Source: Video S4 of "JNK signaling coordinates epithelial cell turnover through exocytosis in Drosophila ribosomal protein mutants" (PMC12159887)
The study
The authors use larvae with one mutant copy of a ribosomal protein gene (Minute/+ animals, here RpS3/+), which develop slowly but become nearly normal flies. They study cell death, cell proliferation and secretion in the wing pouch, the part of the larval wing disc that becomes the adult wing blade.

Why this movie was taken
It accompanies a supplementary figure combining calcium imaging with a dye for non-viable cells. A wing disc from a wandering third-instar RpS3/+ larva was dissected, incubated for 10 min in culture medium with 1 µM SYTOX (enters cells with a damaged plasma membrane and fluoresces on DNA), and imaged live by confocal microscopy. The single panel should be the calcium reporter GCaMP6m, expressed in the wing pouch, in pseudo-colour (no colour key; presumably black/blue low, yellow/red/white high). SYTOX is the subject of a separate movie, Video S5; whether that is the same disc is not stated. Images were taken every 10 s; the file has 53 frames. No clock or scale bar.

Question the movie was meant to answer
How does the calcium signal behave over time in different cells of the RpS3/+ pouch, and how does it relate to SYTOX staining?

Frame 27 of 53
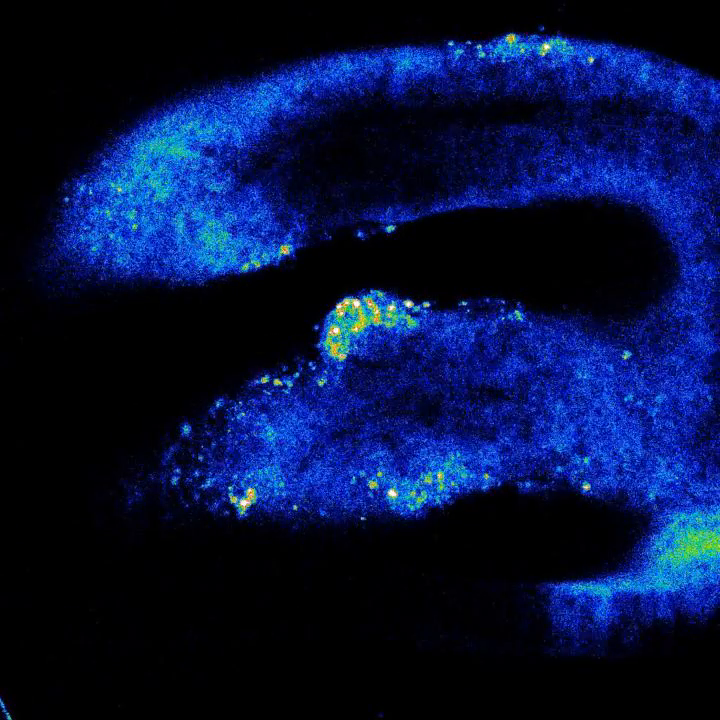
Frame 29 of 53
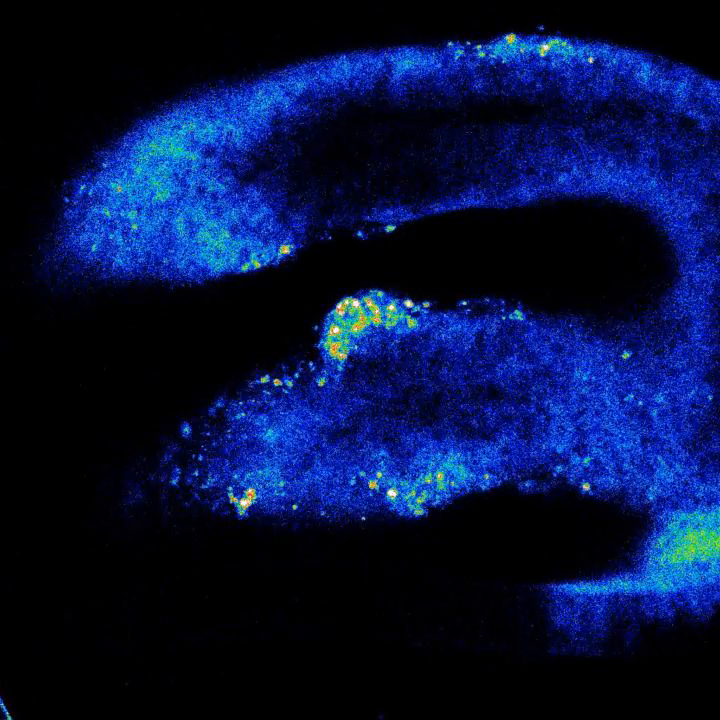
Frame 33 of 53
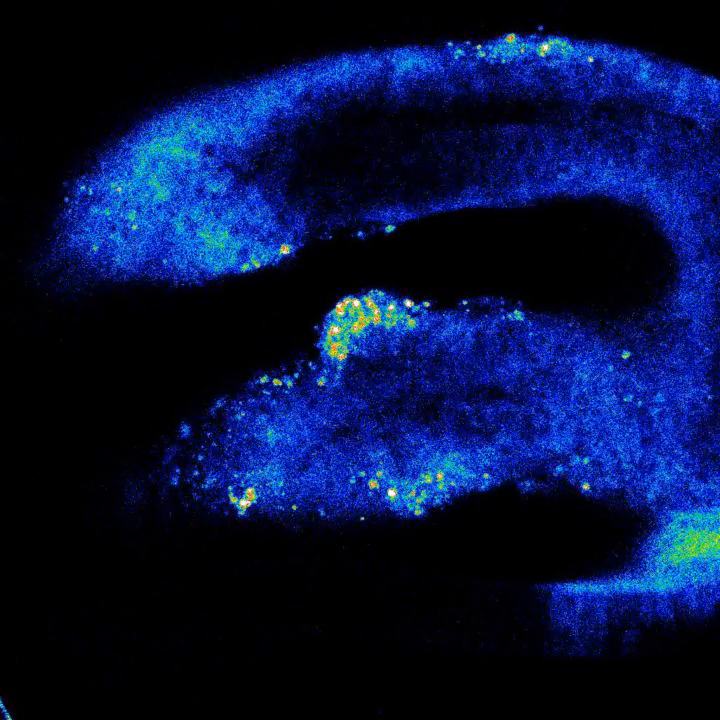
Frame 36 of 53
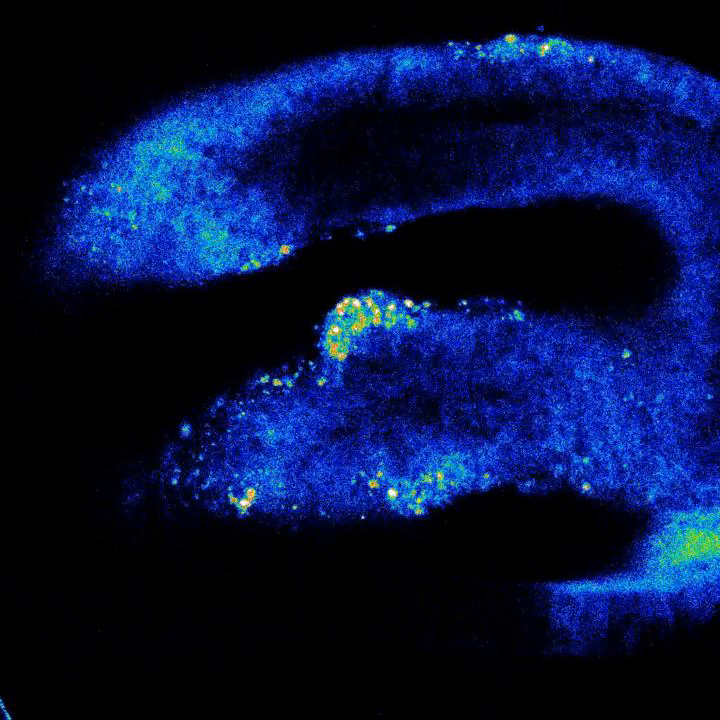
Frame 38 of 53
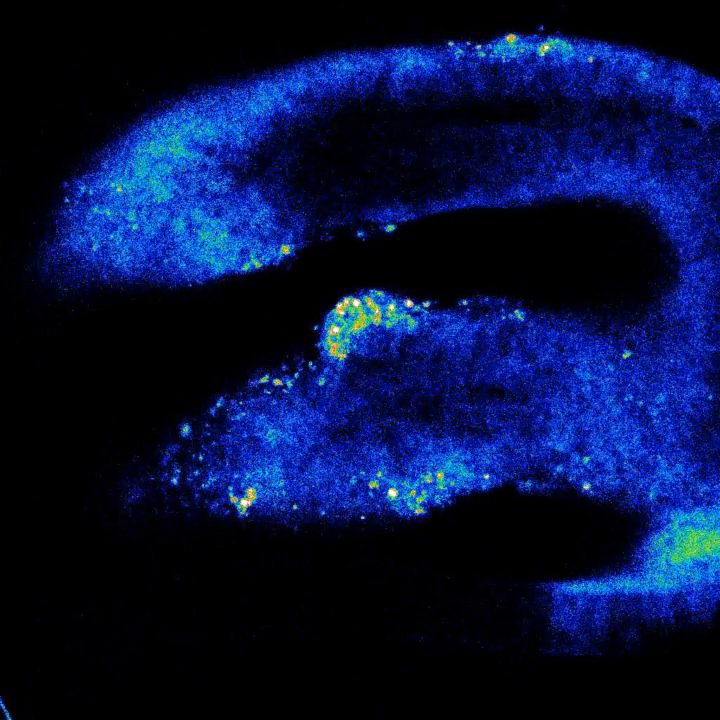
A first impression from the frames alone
Compact bodies switch on in one 10 s step, with no earlier calcium rise, and only at existing SYTOX-positive clusters. Seen in frames and recorded in the notes: new bodies reach full brightness within one interval at about 260, 270 and 380 s, with SYTOX jumping in the same frame of the companion recording, and they do not recover as the calcium spikes do. The second-gap body from 380 s is absent in frame 38, present in frame 39, and in the same place in frame 53. Known: calcium overload often precedes or accompanies necrotic membrane failure, and SYTOX needs a breached membrane. Inference: the steps may be sudden membrane failure (primary lysis, or secondary necrosis of cells already dying) without a calcium prelude longer than 10 s. All three fall inside or at the edge of existing clusters, so death may be locally contagious, dying cells may already have been grouped, or clusters may trap drifting stained fragments. The immobility of the 380 s body after it appears argues mildly against a loosely drifting fragment.

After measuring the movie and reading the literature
Dead-cell dye switches on suddenly, imitating calcium
In one fly wing disc, three small bodies in or beside groups of already stained dead cells turned positive for a dead-cell dye within one 10-second frame, and their simultaneous "calcium" jump is about the size expected if the blue dye leaked into the calcium channel, so it says little about calcium at or after the jump.

Two tests that would decide the cause cannot be run: there is no disc with SYTOX but without GCaMP, and no z-stack with a membrane or caspase marker. What is seen is narrower than the first reader's title: three bodies in one disc.

Those three steps are real. Videos S4 and S5 record the same disc on one time base, and a step search run independently on each gives the same three events and nothing else of comparable size, at frames 27, 28 and 39. All three bodies reach final brightness and width in their first frame and stay in place. None shows a rise in either channel beforehand, although the same measurement picks up an ordinary calcium flash elsewhere, where SYTOX stays at zero. One body later dims by about a third in both channels.

The accompanying calcium jump is probably not calcium. The dye is SYTOX Blue, emitting about 24 nm from GFP. Among 91 bodies away from the events, brightness in the calcium movie follows SYTOX with r = 0.98, and that line predicts the three jumps to about one standard deviation. All 52 of the brighter static spots in the calcium movie carry SYTOX. Evidence the other way: 28 of 62 fainter spots lack SYTOX; the third event keeps a rise after unmixing at three of four slopes, and the other two do so at the lowest slope; channel covariation after the first step is weak. A modest true calcium rise is therefore not excluded. I infer that most of the jump is dye, which also weakens Figure S1J, where both channels mirror each other. The dye-free Figure 1M is unaffected.

What remains is sudden dye positivity. No stained neighbour vanishes, the field does not jump, and the bodies are sharp at once. This favours membrane failure in place, and secondary necrosis is the ordinary explanation in a tissue full of caspase-positive cells. Arrival from another plane between frames remains possible, especially for the third event, which follows slight dimming of other bodies.

The clustering claim is weak. Inside the death zone, three random positions would lie as close to existing SYTOX with probability 0.025 at one threshold and 0.127 at a stricter one. Contagion is not shown.

The nearest paper opened uses SYTOX Blue entry to read secondary necrosis in mammalian populations. Only three single-body entry times in a living Minute disc are added here; the source paper, as far as read and viewed, reports neither these nor a leak control.

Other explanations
(a) A pre-stained fragment arrives from another plane or the gap between frames, or a local focus change (about 30%). For: no intermediate frame in 3 of 3; E2 and E3 later fade; dimming of other bodies at frames 37-38 before E3; all three lie 6-11 px from the tissue edge. Against: no global shift, no matched loss, constant width and position from the first frame. A z-stack is needed; cannot be run.
(b) Real calcium saturation of GCaMP at membrane failure as the main S4 source (about 15%). For: expected in a breached cell; E3 residual above the leak at three of four slopes; weak E1 covariation. Against: all three steps lie within about 1.1 SD of the leak line. A GCaMP-free SYTOX disc is needed; cannot be run.
(c) Locally promoted lysis (about 8%). Test run: chance that three independent positions fall as close as the farthest event is 0.0016 over all tissue, 0.0026 within 15 px of the edge, 0.025 within the death zone (within 25 px of SYTOX), but 0.127 in the death zone at the stricter threshold. So proximity beyond ordinary death patterning is not established. E1 and E2, one frame apart, are about 215 px apart.
(d) Splice, repeat or compression artefact (<2%): all successive frame differences are 7.7-8.0.

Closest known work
Nearest opened: PMC8720079 (passages), SYTOX Blue entry as the readout of secondary necrosis after apoptosis; same process, but mammalian cells by flow cytometry. Left as new: three single-body entry times under 10 s in a living Minute wing disc. PMC12159887 (source, passages): same disc and co-localisation; no steps, no leak control. PMC2442066 (passages): SYTOX Blue 480 nm, GFP 504 nm; it used SYTOX Orange with GFP because those spectra do not overlap; the methods point behind the leak reading. It also states generally that SYTOX stains can be combined with GFP plants without spectral overlap, which goes against my reading. PMC7842893 (passages): patterned massive caspase-positive death in RpS3/+ pouches; no lysis timing seen. PMC3779319 (search abstract only): apoptosis-induced apoptosis through Eiger/JNK, long-range. PMC4980486 (search abstract only): calcium waves in cultured wing discs.

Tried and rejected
Earlier calcium rise: none within noise, 0 of 3. Small SYTOX dip before E1 and E2 as swelling before lysis: too small. E1's dark area shrinking one frame early (46, 44, 35 px in frames 24-26): 35 is just outside its earlier 37-46 range; not claimed. Matched disappearance of a neighbour: none. Broad or dim first frame from focusing in: none, 0 of 3. S3's +5.2 step as a dye-free counterpart: a recovering flash. Corner object as a leak calibrator: different ratio and unknown identity, excluded. Graph-based colour-map recovery failed; the 16-colour LUT matching the printed key was used, mean RGB residual 14, so S4 values are approximate.

